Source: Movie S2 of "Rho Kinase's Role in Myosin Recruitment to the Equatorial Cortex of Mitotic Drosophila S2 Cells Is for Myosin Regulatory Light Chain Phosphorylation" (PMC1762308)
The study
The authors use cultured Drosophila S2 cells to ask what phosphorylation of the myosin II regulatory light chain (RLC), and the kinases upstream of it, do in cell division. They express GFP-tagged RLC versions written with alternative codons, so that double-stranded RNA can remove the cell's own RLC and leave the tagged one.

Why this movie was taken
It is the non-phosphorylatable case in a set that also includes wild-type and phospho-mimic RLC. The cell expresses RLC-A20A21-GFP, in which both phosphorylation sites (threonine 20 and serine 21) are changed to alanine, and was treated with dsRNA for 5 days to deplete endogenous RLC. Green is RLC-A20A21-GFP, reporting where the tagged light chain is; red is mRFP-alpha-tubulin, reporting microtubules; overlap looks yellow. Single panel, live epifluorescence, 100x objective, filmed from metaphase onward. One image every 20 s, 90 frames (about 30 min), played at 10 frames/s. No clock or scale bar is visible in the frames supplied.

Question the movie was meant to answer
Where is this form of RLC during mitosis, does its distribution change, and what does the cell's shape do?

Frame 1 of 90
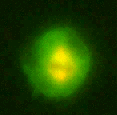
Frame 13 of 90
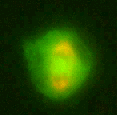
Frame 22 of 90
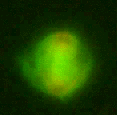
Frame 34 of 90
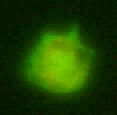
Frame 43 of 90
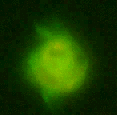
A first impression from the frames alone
Non-phosphorylatable RLC forms a spindle-wide column in anaphase that disappears with the central spindle. Seen: RLC-A20A21-GFP becomes brightest between the separating tubulin masses (frames 11-13). It then holds as a fairly straight-sided column about as wide as the spindle (16-26) and spreads out by about 31-36, as the inner tubulin bands merge. Known: S2 spindles lie in a region from which large organelles are largely excluded, so a soluble protein can look enriched there. Inference: the column may be soluble RLC in an organelle-poor compartment that collapses at mitotic exit. Alternatively, a phosphorylation-independent pool may be held weakly on midzone microtubules or on membranes around the spindle. The shared lifetime of column and midzone is not explained by free diffusion through an open cytoplasm.

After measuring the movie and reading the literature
Inactive myosin fills space vacated by chromosomes
In the one fly cell filmed with a myosin light chain that cannot be phosphorylated, a bright column between the separating chromosomes appears where a dim band, probably the chromosomes, splits and moves away from an already bright spindle, so a new structure is not needed to explain it, although no test here excludes weak binding.

The decisive tests cannot be run on these files: there is no free GFP, DNA or organelle marker, z-stack or FRAP. The column is seen in 1 of 1 cell expressing non-phosphorylatable RLC and clearly in 0 of 4 other movies, so nothing below extends beyond this cell.

The column is real, but it does not arise from an evenly filled cell. In metaphase RLC already looks bright over the spindle, except for a dim band across the middle. From frame 9 the band splits, and by frames 13-16 two dips have moved towards the poles. Green between them reaches 207-208, matching the raw metaphase half-spindle peaks of 207. A difference image gives +39 at the midplane and -25 at each new dip. Red falls meanwhile and cell-mean green is flat, so neither bleed-through nor bleaching makes the rise. The simplest reading is that chromosomes shade the spindle and uncover it as they leave. That the dips are chromosomes is inference.

Several measurements limit this reading. Bleed-through could not be calibrated; correcting for it leaves the interzone 2-8% above metaphase at the lowest slopes and about 18% above at the metaphase slope, so some real gain is possible. Across the spindle edge green is 1.27-1.31, against 1.11-1.20 for a filled sphere, so thickness explains part of the contrast. Among the other movies a metaphase excess over thickness is marginal in S1 and absent in S3, S4 and S5. S4, whose RLC is diffuse, is the nearest control and speaks against a generally enriched spindle compartment, though its multipolar shape and bright neighbour make it weak.

Loss of the column is gradual and one-sided. The left flank fills (column/flank 2.11 at frame 13, 1.34 at 34); the right stays at 1.63-1.79 through frame 43. Tubulin is also low on the right, which fits less accessible volume there, but on the left the channels differ (1.34 green, 1.48 red at frame 34). Timing shared with the central spindle therefore decides neither diffusion nor binding.

S2 electron microscopy shows mitochondria mostly excluded from the spindle area through anaphase, with ER around it, and embryo studies report soluble proteins enriched there, explained by binding rather than a barrier. Figure 2C of the source paper shows the bright interzone, while its text discusses only absence from the equatorial cortex. What remains is an undiscussed single-cell instance of a known kind, of low interest.

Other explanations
1. Weak phosphorylation-independent retention on midzone microtubules or spindle matrix: about 15%. For: column and tubulin column fade over a similar period; a 2-18% gain over metaphase remains after bleed-through correction; S4 lacks enrichment beyond thickness. Against: no fibre or overlap band at this resolution; the column is brightest where tubulin is dimmer than in the half-spindles (frames 13-20).
2. Thickness, shape change and focus alone: about 12%. For: a sphere model explains 67-80% of green variance, and bleb and flank changes are large. Against: the rise comes with paired dips within 4-5 frames, at roughly constant cell area (3112-3295 px, frames 9-16) and cell mean.
3. Bleed-through as main cause: about 4%. It cannot cause the anaphase rise because red falls, but may supply much of the metaphase excess.
4. Out-of-focus equatorial cortical myosin: about 4%. No edge-on equatorial line is seen, unlike S1, S3 and S5.
The first reader's argument that shared lifetime is unexplained by diffusion is not compelling: a diffusing protein follows accessible volume, and that could change at mitotic exit. This is reasoning, not a measurement here.

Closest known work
Nearest: PMC6003134 (opened passages), S2 electron microscopy: ER discontinuously surrounds the spindle with mitochondria attached, through metaphase, anaphase and early telophase, and mitochondria are mostly excluded from the spindle area; it cites earlier work that soluble tubulin, Megator and Mad-2 accumulate in the nuclear space in early prometaphase, then spread within about 10 min. Same cell type and region; differs in stage of the soluble-protein enrichment and has no RLC. What is left as new is only the RLC-A20A21 interzone signal in one cell.
PMC4114980 (opened passages): reports earlier embryo work, unpolymerised tubulin about 1.6-fold enriched in the nuclear space in colchicine, attributed to binding, without a diffusion barrier.
PMC6261614 (opened passages): Cyclin B, Polo and Ran enriched in the embryo spindle matrix, Greatwall not; no barrier to dextrans up to 2000 kDa, which keeps binding alive as a rival.
PMC3737224 (opened passages): diphosphorylated RLC at the mammalian midzone independently of heavy chain; opposite phosphorylation state.
PMC1762308: source paper, opened.
The organelle-exclusion study cited as ref. 49 in PMC6003134 was not found by search and not opened.

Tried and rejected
Bleaching, green saturation, repeated frames (consecutive differences all 2.5-3.2), drift (mask centroid ranges about 4 px over frames 1-45) and bleed-through as causes of the frame 9-13 rise: rejected. Thickness alone: leaves the paired dips unexplained. Green/red ratio maps: before about frame 28 they mainly follow microtubule density, so they do not isolate RLC binding. Green-red correlation as proof of a shared compartment: dropped, since it is also high in metaphase. S1, S3 and S5 interzones: not usable under furrow myosin. Bleed-through calibration: failed to give one slope. Searches for published RLC-AA midzone enrichment in fly cells found none.

